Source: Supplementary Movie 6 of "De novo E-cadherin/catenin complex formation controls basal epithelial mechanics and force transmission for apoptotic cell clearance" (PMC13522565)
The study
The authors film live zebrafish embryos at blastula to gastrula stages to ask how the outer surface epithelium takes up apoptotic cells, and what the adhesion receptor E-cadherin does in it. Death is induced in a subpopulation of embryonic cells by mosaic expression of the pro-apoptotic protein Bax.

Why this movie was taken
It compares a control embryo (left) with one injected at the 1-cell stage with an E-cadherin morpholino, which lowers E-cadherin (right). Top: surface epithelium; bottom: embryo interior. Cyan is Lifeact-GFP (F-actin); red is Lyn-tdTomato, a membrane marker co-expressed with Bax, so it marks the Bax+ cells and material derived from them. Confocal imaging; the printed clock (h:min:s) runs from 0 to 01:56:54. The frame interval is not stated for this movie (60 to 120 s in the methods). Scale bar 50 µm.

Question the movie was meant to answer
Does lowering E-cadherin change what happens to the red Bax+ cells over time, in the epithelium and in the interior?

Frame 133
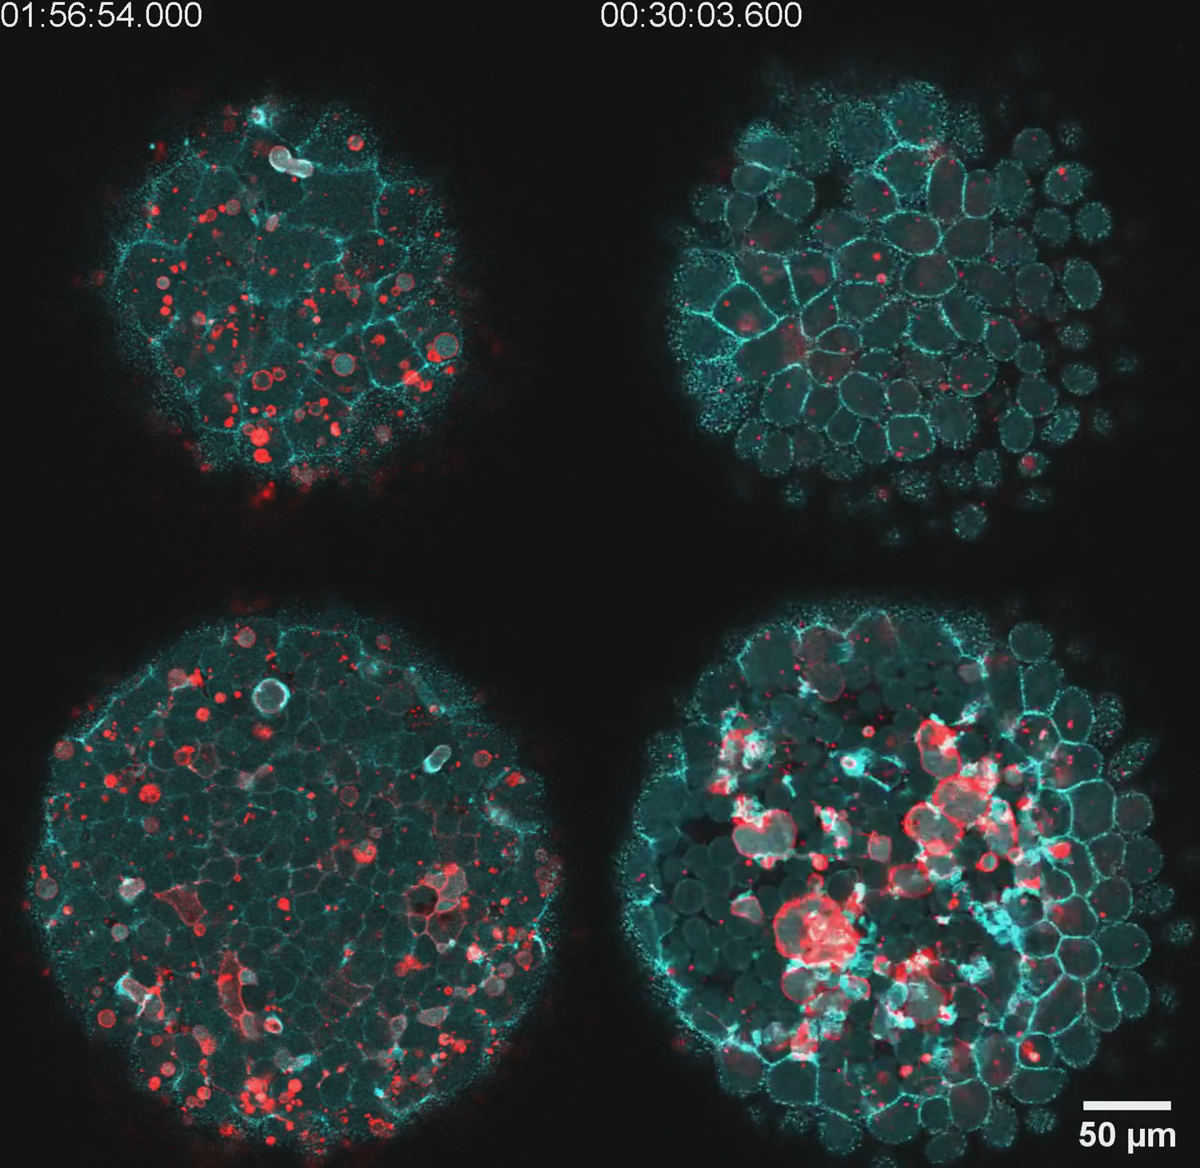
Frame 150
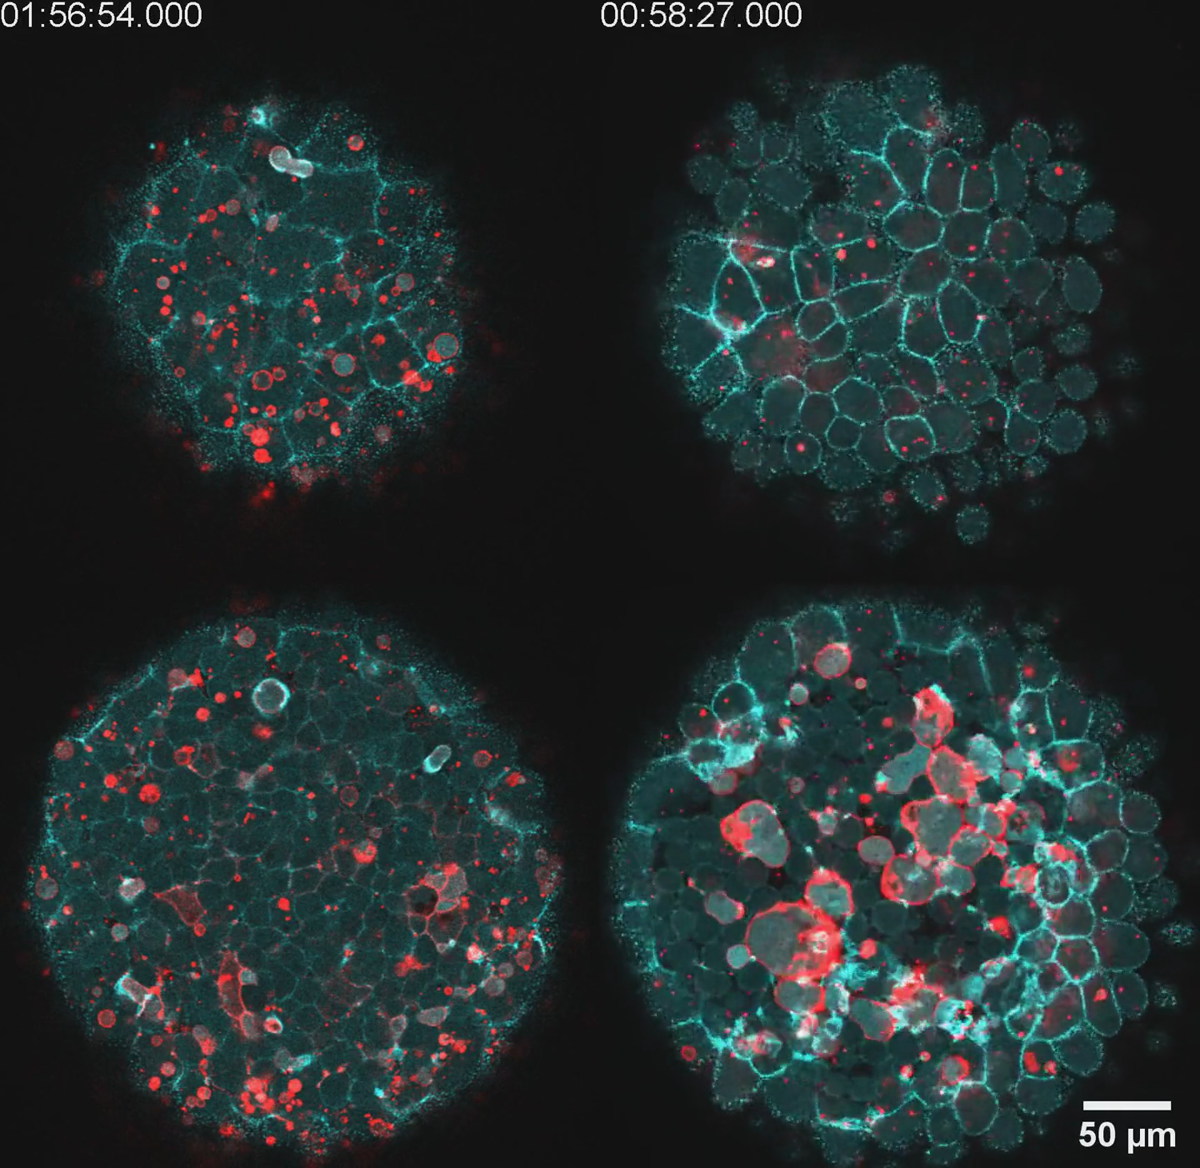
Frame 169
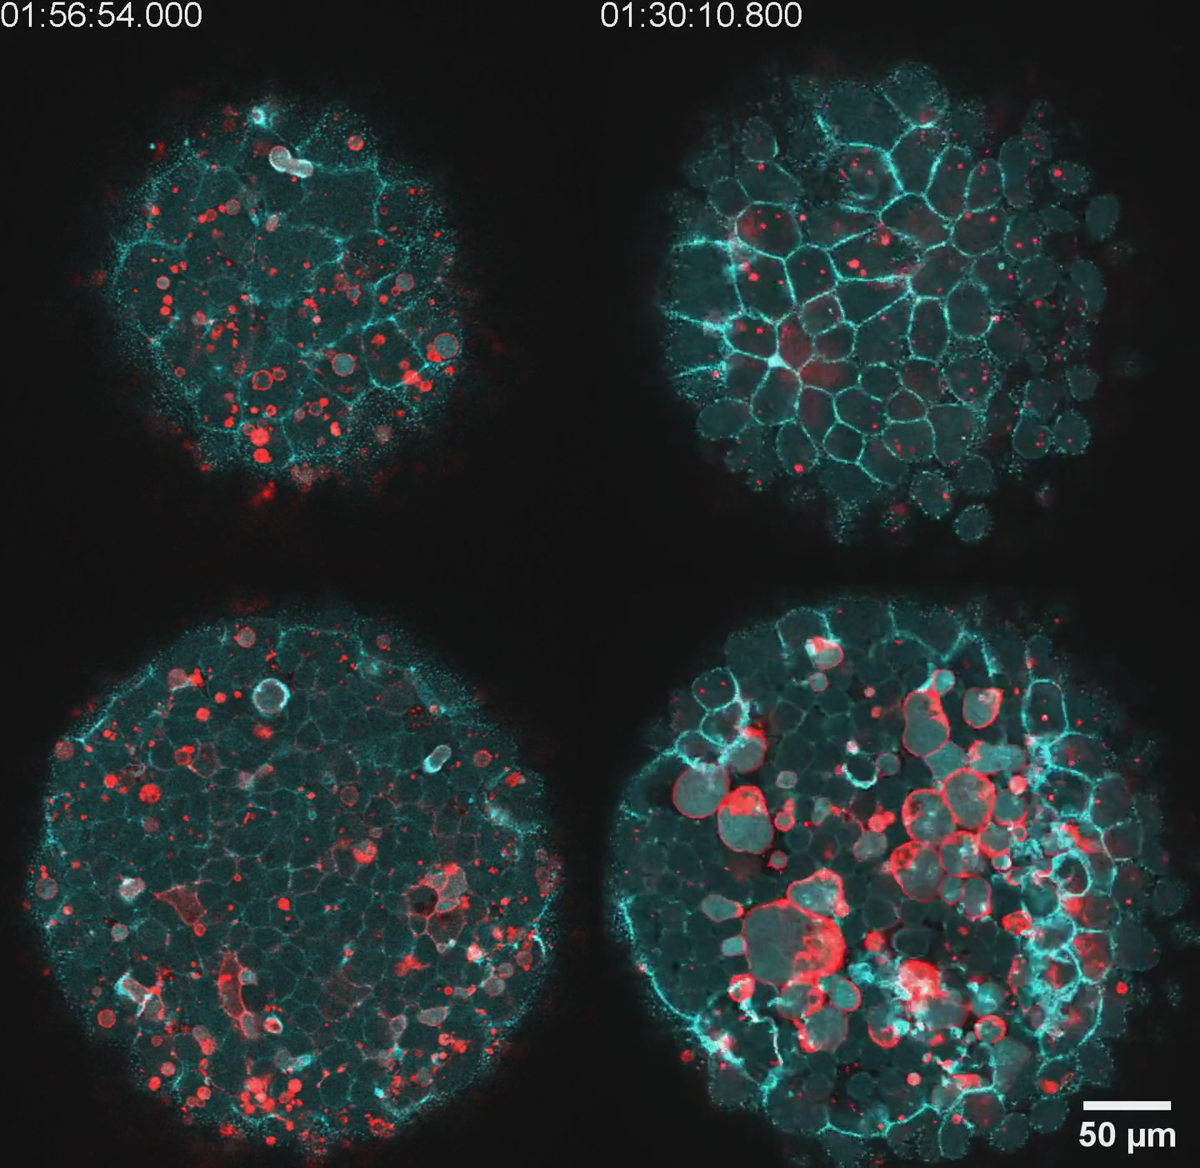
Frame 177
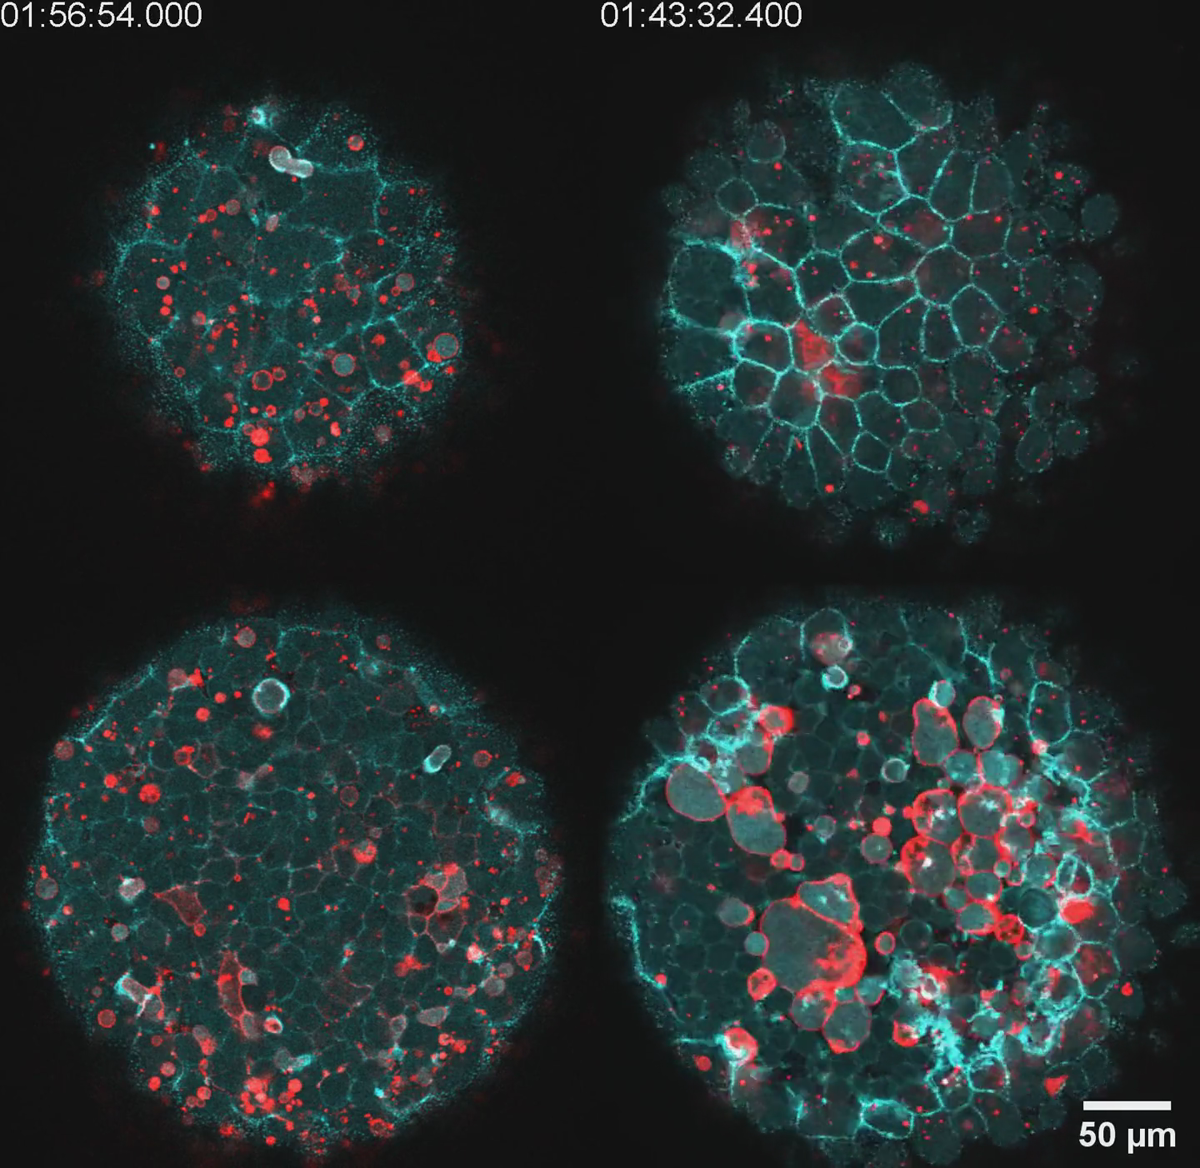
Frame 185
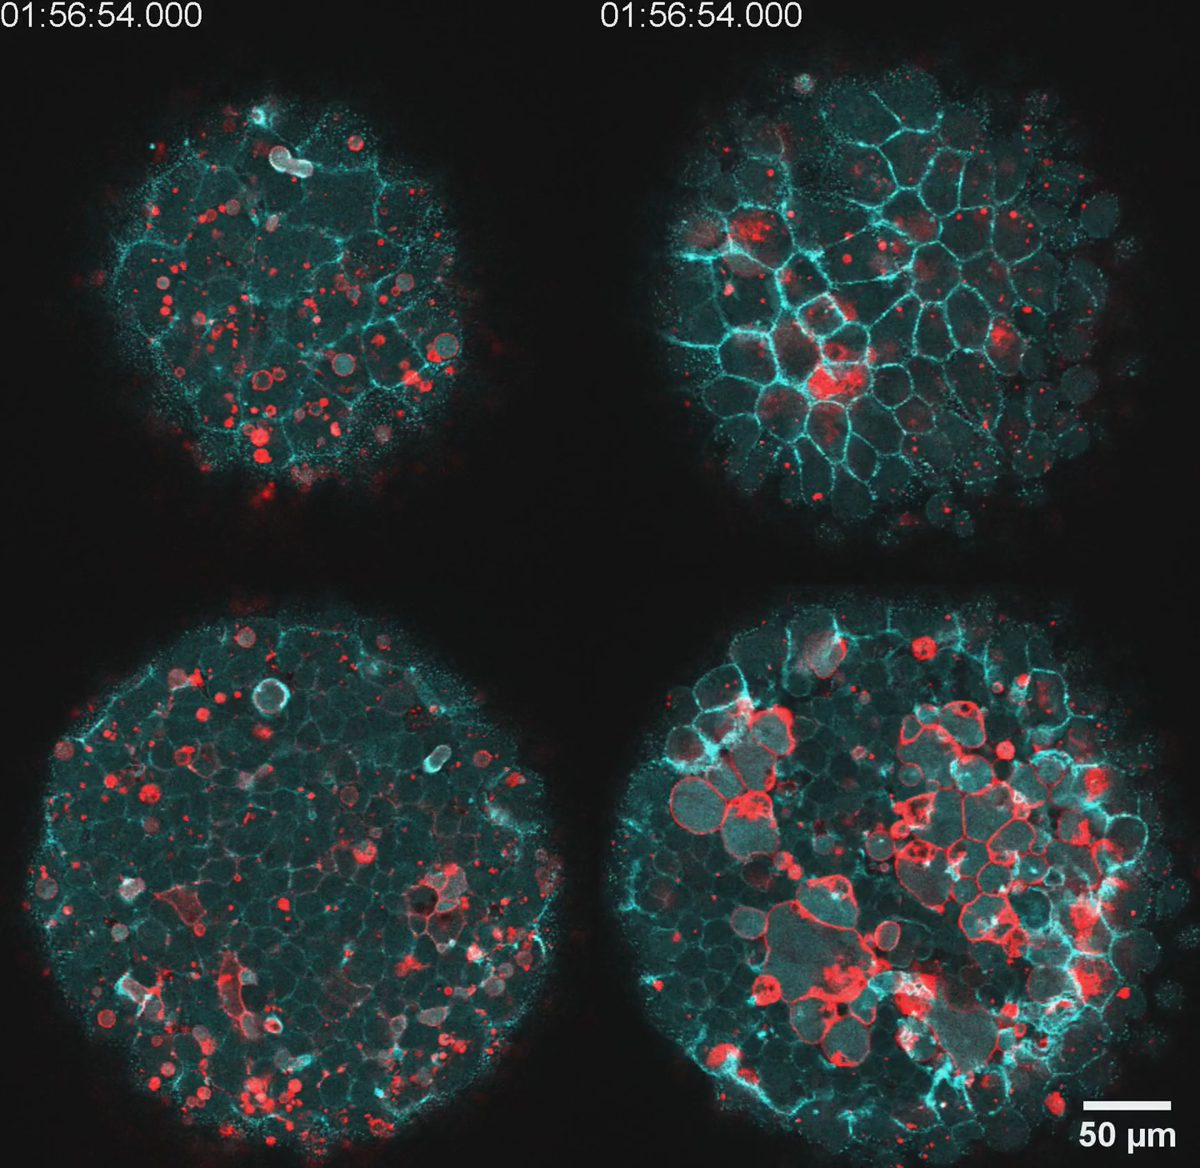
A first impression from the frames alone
Giant Lyn+ cells, several times wider than Lyn-negative deep cells, persist and appear to enlarge. The largest body spans about 50 µm at 0:58 and about 60 µm at 1:57 (earlier notes), against about 13 µm for Lyn-negative neighbours. The control shows no comparable giants in the sampled frames. Established knowledge: blastula cells shrink through cleavage, so cells that stopped dividing early stay large. Inference: early arrest could explain a large size, but apparent growth over the last hour would need swelling, fusion, absorption of neighbours or a changing optical section.

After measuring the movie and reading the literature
Giant dying cells persist; one widens in section
In three E-cadherin-depleted zebrafish embryos some Bax-expressing cells stay two to four times wider than ordinary deep cells; in the main movie one of two followed cells nearly doubles its area in the imaged plane over about 72 minutes, but a single optical plane cannot show whether its volume grew.

Volume, nuclear number, lineage and dose-matched controls could not be tested here, so the cause of the large size and of the widening is open.

Seen: in the E-cadherin knockdown interior a few Bax+ cells are far larger than the deep cells around them. The largest, A, is about 41 µm across (equivalent diameter) at frame 142 and 56 µm at 185; the cell opposite, B, is about 34 µm; Lyn-negative cells are roughly 14-17 µm. Sampled control frames reach about 20-25 µm. Such giants persist in 3 of 3 E-cadherin morphants viewed.

"Appear to enlarge" holds for 1 of 2 cells followed. A's section grows 1.9-fold from frame 142 to 185, 1.44-fold from frame 150, where its rim is clear; B, same plane and method, stays at 840-1027 µm2. In the tracking movie one body, picked because it looked larger, grows 1.56-fold. Cluster members were not measured.

Does A gain volume? The movie is one fixed plane, nominally 10 µm deep. Plane drift, inferred at 1-1.5 µm, is too small to explain A. A changes from folded with bright actin to smooth; red haze over its cytosol falls 77 to 46 and red in the epithelial plane above rises 56 to 130. That fits a cell rounding and rising through the plane, but red above B rises as well, 56 to 94, without growth. Lifeact in A drops 20%, against 6% in neighbours and 13% in B. Isotropic water uptake would predict about 2.6-fold dilution, so it is unlikely alone, but display scaling is unknown, and in the tracking-movie body blue falls late from 105 to 75. Fusion would not dilute; septum-like sheets at frames 146-162 keep it open, though no opening between separate cells was resolved.

Why so large? Early division arrest is the likely reason, by inference only: zbax is injected at the 16-32-cell stage and kills near dome stage.

The source paper already reports larger interior targets in E-cadherin morphants (Fig 2E legend), and after DECMA-1 and p120-catenin loss. What is left as new is the time course of single cells. I could not view the main figures.

Verdict: persistence confirmed and largely ordinary; widening confirmed in section for A and one other-movie body, refuted for B, undecided in volume. The original z-stacks, about 30 µm deep, could help for cells that fit in them.

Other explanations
1. True swelling (secondary necrosis or oncosis), about 20%. For: smoothing, clearing cytosol, Lifeact down 20% against 6% in neighbours, late fall in the SM9 body. Against: at most about 1.35-fold dilution after an assumed offset of 20; closed rim and retained Lifeact; B dims 13% with no growth; A's Lifeact rose slightly (86 to 92) from frame 136 to 150 while its section grew. Display scaling is unknown, so the test is weak.
2. Fusion or absorption of neighbours, about 15%. For: septum-like red sheets and an enclosed compartment in A at frames 146-162 become an open patch by 185; it would not dilute Lifeact. Against: no opening between two separate cells resolved in any of the frames viewed; neighbours keep rims; the SM9 pair keeps a dividing membrane to the end; folds or endomembrane look the same.
3. Focus or stage drift alone, about 5%: too small, and B does not grow.
4. Flattening under epiboly: cannot be separated without z; counted within the main reading.
5. Outline error or merging of lobes as sole cause, about 10%: the 1.44-fold rise from frame 150, where the rim is clear, argues against it.
6. For the size itself: a direct effect of E-cadherin loss on division, or simple dose and injection-stage variation. Untested here.

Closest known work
Nearest: PMC13522565 (the source; passages opened): same embryos, larger uncleared targets after E-cadherin loss. What is left as new is only the time course of single cells: one of two followed giants widening in section, and one in SM9.
PMC2733083 (opened, passages read): Xenopus; cells from an SAMDC-injected blastomere segregate into the blastocoel and die around MBT; dissociated embryos lyse by osmotic shock in hypotonic medium. Same: mosaic induced death of deep cells in a blastula. Differs: no E-cadherin loss, no giant persistent cells in the passages read.
PMC7179931 (not opened; abstract opening only): zebrafish maternal-effect cleavage mutants; a lead for why undivided blastomeres stay large.
The earlier epithelial-phagocytosis paper, reference 8 of the source, was not found by search. No paper that the searches returned showed single uncleared Bax+ cells growing; five searches, four of them on topic for zebrafish or this assay.

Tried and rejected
Bulk focus drift as the whole explanation: too small. General enlargement of large cells: contradicted by B. Dilution as a volume gauge: inconclusive; unknown display scaling, non-monotonic in the SM9 body. Epithelial red as a height gauge: rises over A and also over B, so only suggestive. SM12 transplants: no giants, but donor cells may have been selected by size, and each host was shown for about 59 min. SM23: giants persist, growth not measured. Control and neighbour sizes are grid readings, not segmentation. Not run: growth of individual cluster members, an unbiased sample of all giants, matched tracking of single bodies in controls.

